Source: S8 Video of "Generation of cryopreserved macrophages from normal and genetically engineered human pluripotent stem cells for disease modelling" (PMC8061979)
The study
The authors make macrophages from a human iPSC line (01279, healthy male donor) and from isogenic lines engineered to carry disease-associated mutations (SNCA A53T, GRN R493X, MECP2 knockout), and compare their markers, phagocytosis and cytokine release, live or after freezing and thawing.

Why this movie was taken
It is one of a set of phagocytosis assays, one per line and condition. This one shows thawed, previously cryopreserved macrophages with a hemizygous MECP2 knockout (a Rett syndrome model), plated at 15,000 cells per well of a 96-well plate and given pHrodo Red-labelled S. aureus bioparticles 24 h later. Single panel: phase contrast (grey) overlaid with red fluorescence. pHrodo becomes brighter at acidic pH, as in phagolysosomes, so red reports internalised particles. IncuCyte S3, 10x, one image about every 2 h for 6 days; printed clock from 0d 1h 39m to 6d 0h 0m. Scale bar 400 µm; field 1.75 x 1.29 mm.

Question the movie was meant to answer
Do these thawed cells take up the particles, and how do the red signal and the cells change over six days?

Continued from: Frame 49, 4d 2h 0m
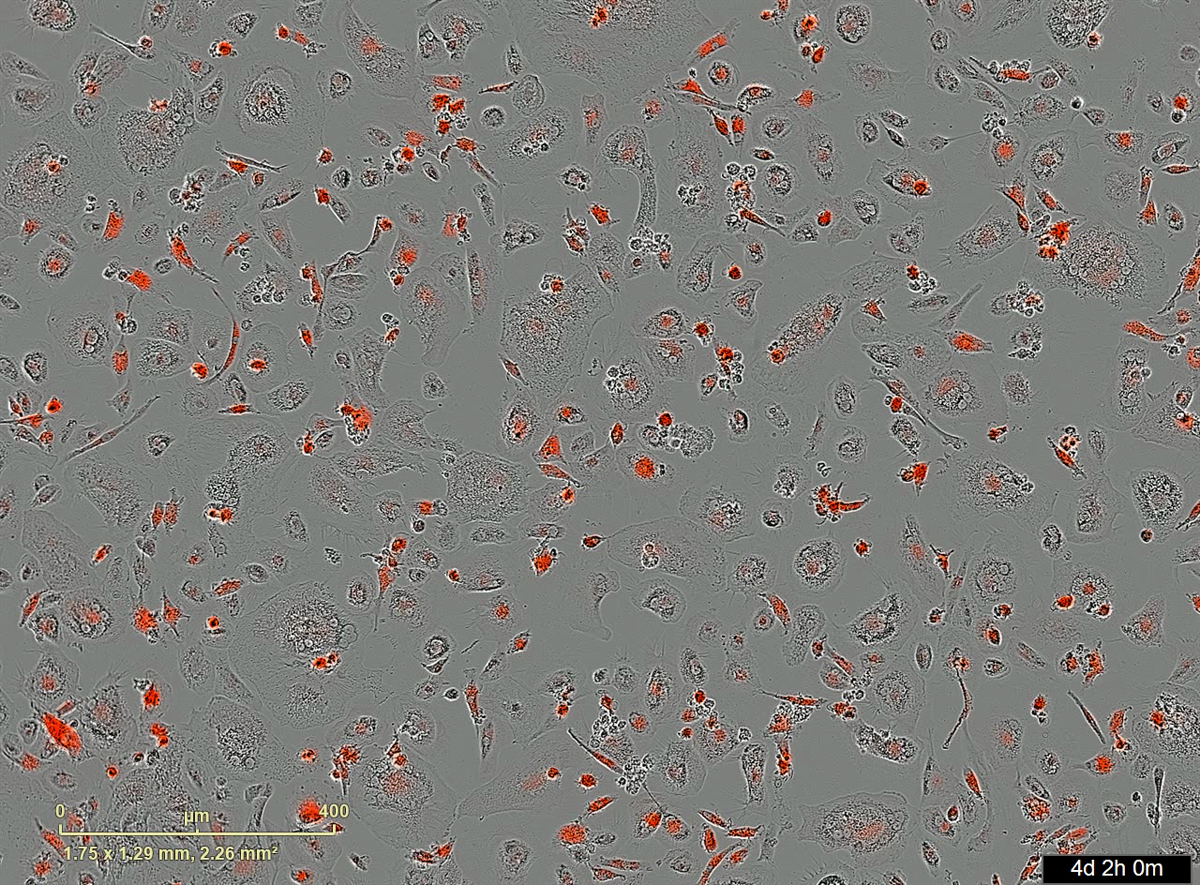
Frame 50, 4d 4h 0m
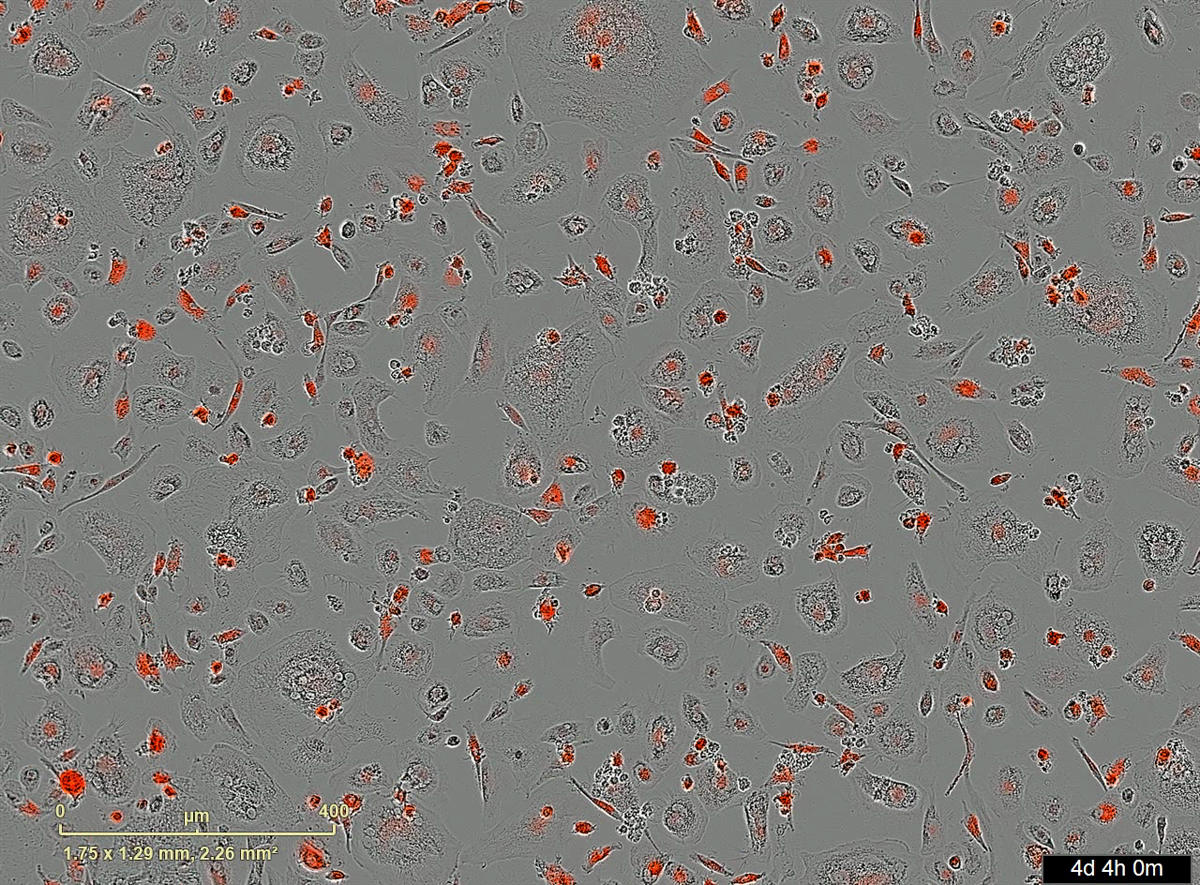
The brightest loaded macrophage completes the contraction begun earlier. Having withdrawn its long process, the broad, elongated cell near the bottom left now pulls into a nearly round body with a thin remnant at one side. Actomyosin tension with release of adhesions probably drives this. Its pHrodo signal stays near the display limit, so a change in acidity cannot be judged. Rounding can also precede division or death, but neither is shown.

The vacuolated giant beside it holds its dense cluster, with several clear, pHrodo-negative vacuoles more distinct at the rim, possibly through swelling or fusion, or a slight focus difference. Its thin skirt and the loaded body at its lower edge persist. In the left-edge giant, the upper and lower masses stay separate with loaded cells at the foot, so that split is not a momentary shape.

At the right-edge giant, the loaded clump loosens along the margin, again showing reversible contact. The top giant shows more signal mainly because the field has shifted. Acidic cargo otherwise persists.

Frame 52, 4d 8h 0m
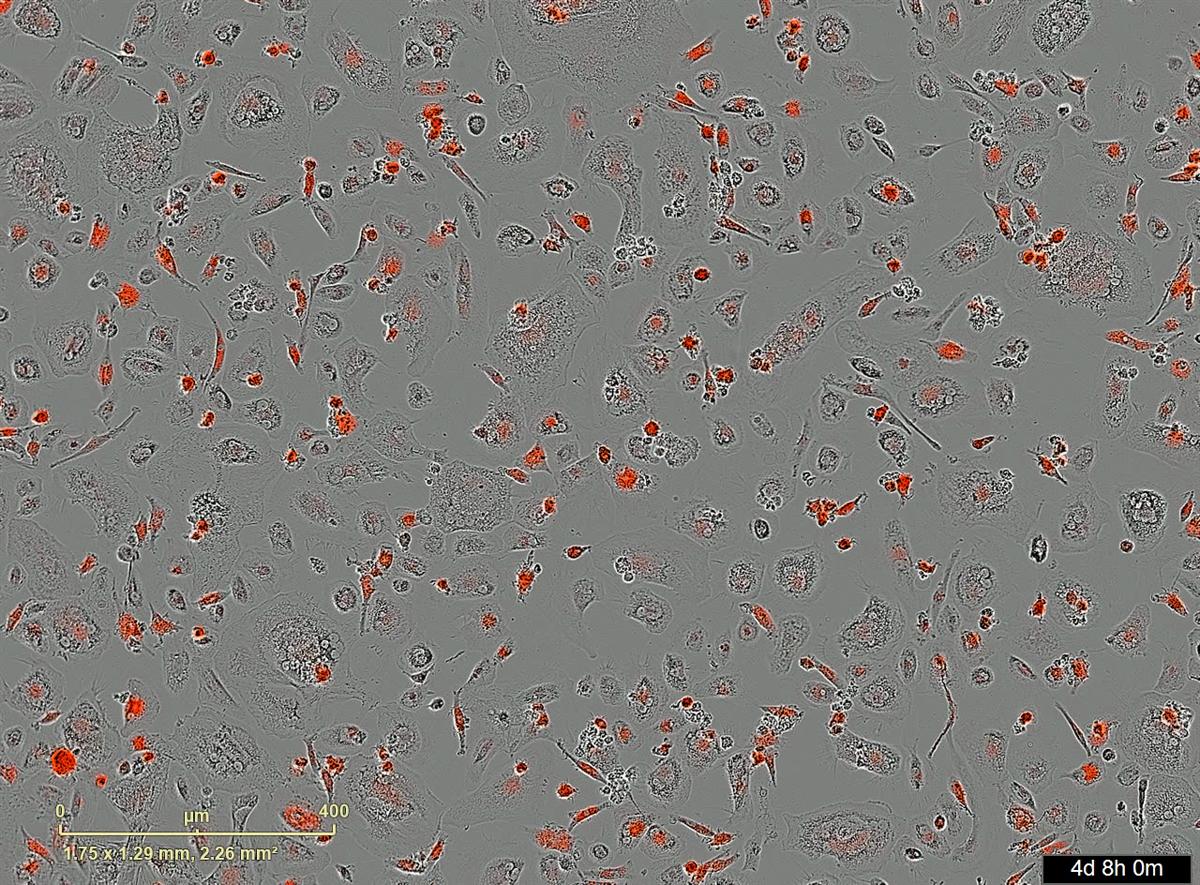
The loaded macrophages keep crawling on and off the giants, which separates borrowed signal from the giants' own. On the right-edge giant, a bright body that lay over the centre at 100 h is no longer there by 102 h. Loaded cells line the margin and only diffuse pHrodo grains remain inside, so part of the strong centre I described earlier was probably overlying cells. In the upper-left giant, a loaded spot near the middle is gone by 104 h, with one now at its lower margin. Its neighbour's upper edge draws into a concave arc, probably by actomyosin tension between adhesions.

In the split left-edge giant, the upper mass rounds up by 102 h. At 104 h a thin strand seems to link it to the lower mass within one broad skirt, favouring one cell with divided contents.

The brightest cell loses its thin remnant and stays round without dividing or lysing, though early death remains possible. The vacuolated giant keeps its clear rim vacuoles, making focus a weaker explanation. Acidic cargo otherwise persists.

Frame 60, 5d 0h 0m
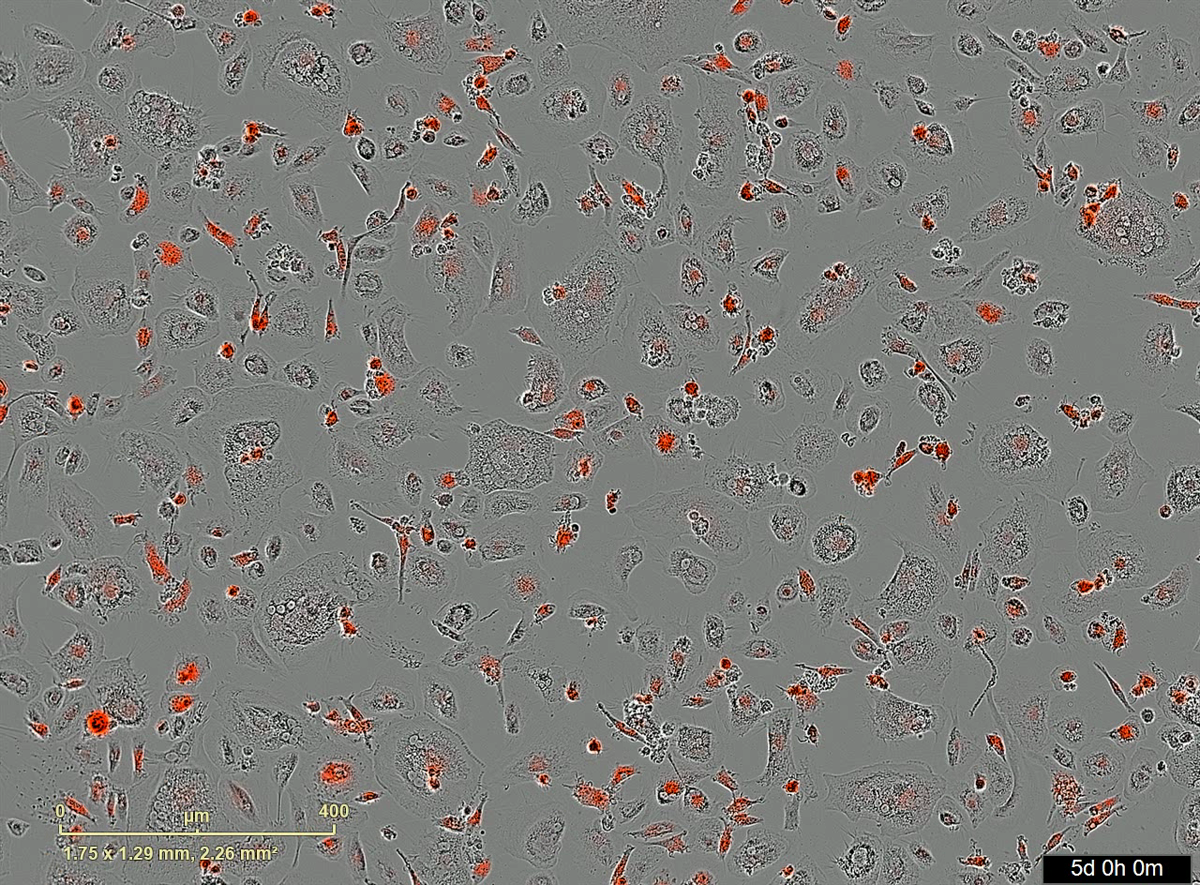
The giants keep reversing their organelle arrangements, while the brightest cell stays arrested. In the left-edge giant, the lower mass broadens by 106 h and joins the upper one by about 118 h into a continuous granular body, again favouring one cell with divided contents. The loaded cells once at its foot now lie where the masses meet, consistent with crawling over the giant. Another loaded body leaves the vacuolated giant's lower edge and circles to its right side, while the vacuoles themselves remain mostly pHrodo-negative.

The right-edge giant now shows several large clear vacuoles, possibly from fusion or swelling of endolysosomes, though focus may sharpen them.

The brightest cell has stayed almost round for about 20 h without dividing, apart from a brief lengthening at 114 h, which is too long for ordinary mitosis. It keeps a nearly constant size, about 40 µm across, with a rough, spiny margin and strong acidity, so nothing here marks it as dying. Nearby, a loaded cell grows branched processes from about 108 h, so motility persists.

Across the population, acidic cargo keeps draining: pHrodo-positive area falls by about 7% between 104 and 118 h and further at 120 h, and is then more than a third below its level at 20 h. Fewer cells are positive, which fits degradation or expulsion of the dye or weaker acidification.

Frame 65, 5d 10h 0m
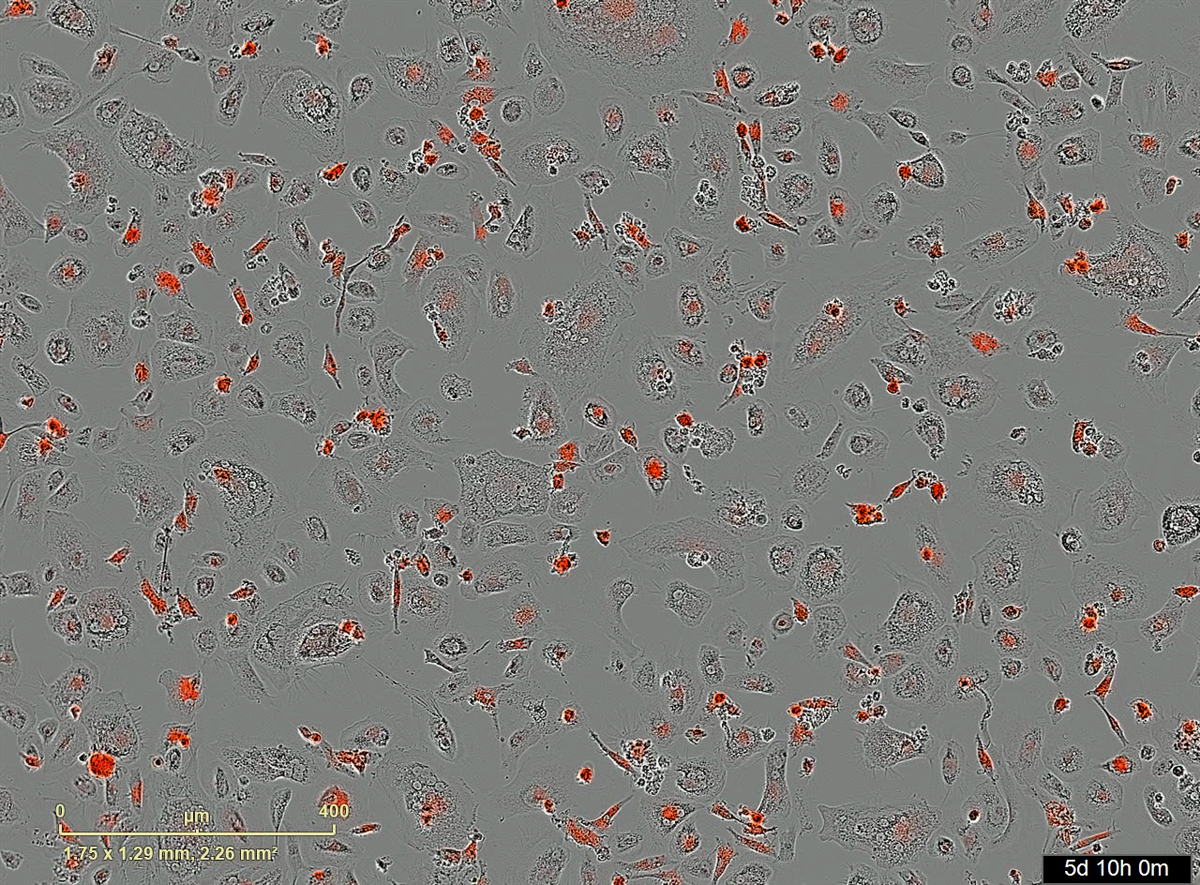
The giants keep moving vacuoles inside a maintained skirt. The vacuolated giant draws its contents into a dense, sharply bounded oval by 128–130 h, leaving larger clear vacuoles outside it at first. The loaded body from its right side climbs onto the oval's upper end. Cortical tension and microtubule transport probably drive the packing, but a separate overlying cell could contribute to the oval. In the left-edge giant, the joined mass compacts by 124–126 h, then broadens to 130 h, so this too reverses. The right-edge giant's large clear vacuoles become less distinct, from remodelling or focus.

The brightest cell neither shrinks nor re-spreads. It stays round, about 40 µm across, with the same spiny margin and strong pHrodo signal. An attached, acidic cell of constant size looks like one held in a contracted state rather than one dying, although a poisoned or senescent cell could look alike.

Many compact cells remain strongly positive, but the weaker signal of 120 h does not recover. pHrodo-positive area over these ten hours averages about a tenth below its level at 106–118 h, so the dimming was part of a lasting decline in acidic cargo. Its cause, whether dye degradation, expulsion or a higher phagosomal pH, is not reported by this probe.

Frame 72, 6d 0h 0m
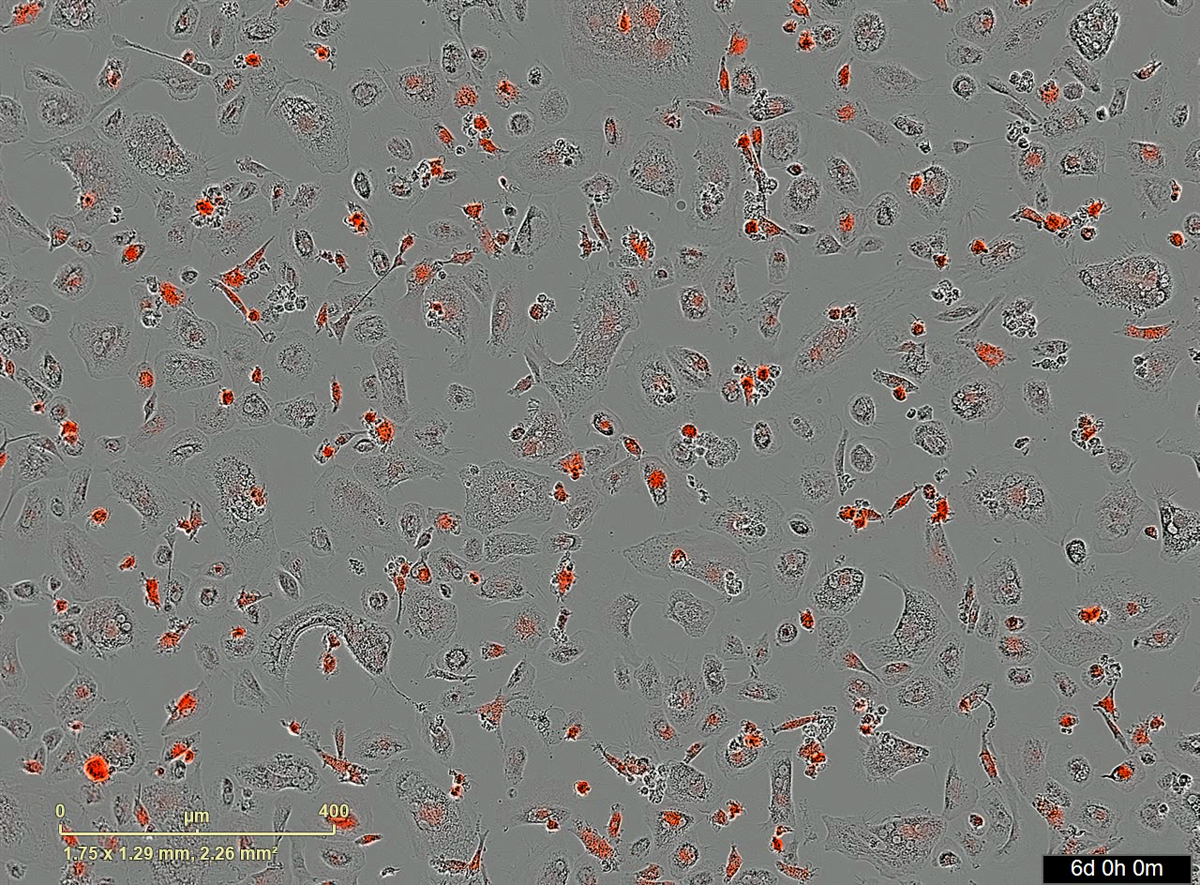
The vacuolated giant turns from packing its organelles to remodelling its whole body. Its dense oval holds to 134 h. By 138 h its lower margin has pulled in, and by 144 h the cell is an arch with granular cytoplasm along its length and a vacuole-rich mass at one foot. Actomyosin tension between anchored ends probably drives this. The spread of the contents favours the oval having been the giant's own vacuoles. The loaded body leaves that oval and, with another, ends in the open gap beneath the arch, so it was a separate, crawling macrophage.

A central giant likewise grows elongated with a concave edge, and loaded cells leave the right-edge giant's tip. The brightest cell stays round, undivided and attached, its fate unresolved.

Over six days, these thawed MECP2-knockout macrophages took up particles early, gained acidic signal in their compact cells during the first 20 h, and then slowly lost it. pHrodo-positive area has fallen by about 40% from its first-day level and strongly bright spots by about half, whereas the surface covered by cells is down only about a tenth. Loss of signal per cell therefore matters more than loss of cells. Many compact cells still carry acidic cargo and stay motile; giants stayed weaker and variable. Without a control line in this movie, effects of the knockout or freezing cannot be judged.

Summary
Macrophages bind particles, engulf them with actin-driven membrane and acidify the phagosome with proton pumps and lysosome fusion; pHrodo reports that acidification. By 1 h 39 min most of these thawed MECP2-knockout cells already carried acidic cargo. Two opposite changes followed. Between 2 and 4 h many flat cells and giants dimmed, while compact and spindle-shaped cells gained signal: the area of intense pHrodo grew by about half between 2 and 20 h. Total positive area then held near 4% of the field until about 2 days and fell slowly, to about 3.4% at 3 d 20 h and 2.5% at 6 d. The top giant regained signal from about 20 h and the right-edge giant from about 44 h, although part of the latter came from loaded cells lying over it.

The small loaded cells kept crawling, stretching, rounding and making reversible contacts. From about 2 days, the giants repeatedly gathered and released their vacuoles, probably through cortical tension and microtubule transport: one dense knot formed by 2 d 10 h and loosened by 3 d 20 h. Another giant became an arch by 6 d. Most cells stayed attached.

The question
The movie answers partly. Uptake is well supported: at 1 h 39 min pHrodo lies inside most cells while specks between them are almost all non-fluorescent. It had begun before the first frame, so its onset is missing, and no inhibitor or particle-free control excludes cell autofluorescence. Signal peaks within the first day, later than the 5 h plateau reported for mouse macrophages given S. aureus particles [PMC5012892], and then about 40% of the positive area is lost. Cell cover falls only about a tenth, so the loss is mainly per cell: dye degradation, weaker acidification, expulsion or thinning could each contribute. Falling background exaggerates the early dimming of thin cells.

The same study's movie of thawed, unedited 01279 cells follows the same course, with an early rise, a first-day peak and a similar or deeper decline, so none of these features is peculiar to MECP2 loss. Live MECP2-knockout cells start dimmer and decline further. Live 01279 cells keep far more signal, but they cover much more of the surface. With one field per condition, effects of the knockout or of freezing cannot be ranked.

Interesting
First, the giants hold weak pHrodo signal in vacuole-rich cytoplasm. They may digest cargo faster, acidify less or dilute it in a large volume. The pattern is clear, its cause uncertain. Ratiometric pH probes, a pH-insensitive particle label and nuclear staining to test for fusion would separate these.

Second, the giants' vacuoles compact and disperse over hours to days, without clear lysis. This could be reversible organelle transport or a recoverable stress response. I am fairly confident of reversibility in the left-edge giant, less so of mechanism. Lysosome and microtubule reporters, with nocodazole or blebbistatin, would test it.

Third, specks on bare surface fall about fivefold, from roughly 1,300 per square millimetre in the first day to 800 by 44 h and under 300 at 6 d, while pHrodo stays level and then falls. Slow scavenging balanced by faster signal loss could explain this; so could detachment or breakdown of particles. The fall is clear and occurs in the thawed 01279 and live MECP2-knockout movies too; its cause is not. Counting specks in cell-free and cytochalasin-treated wells, and adding a second-colour particle late, would test it.

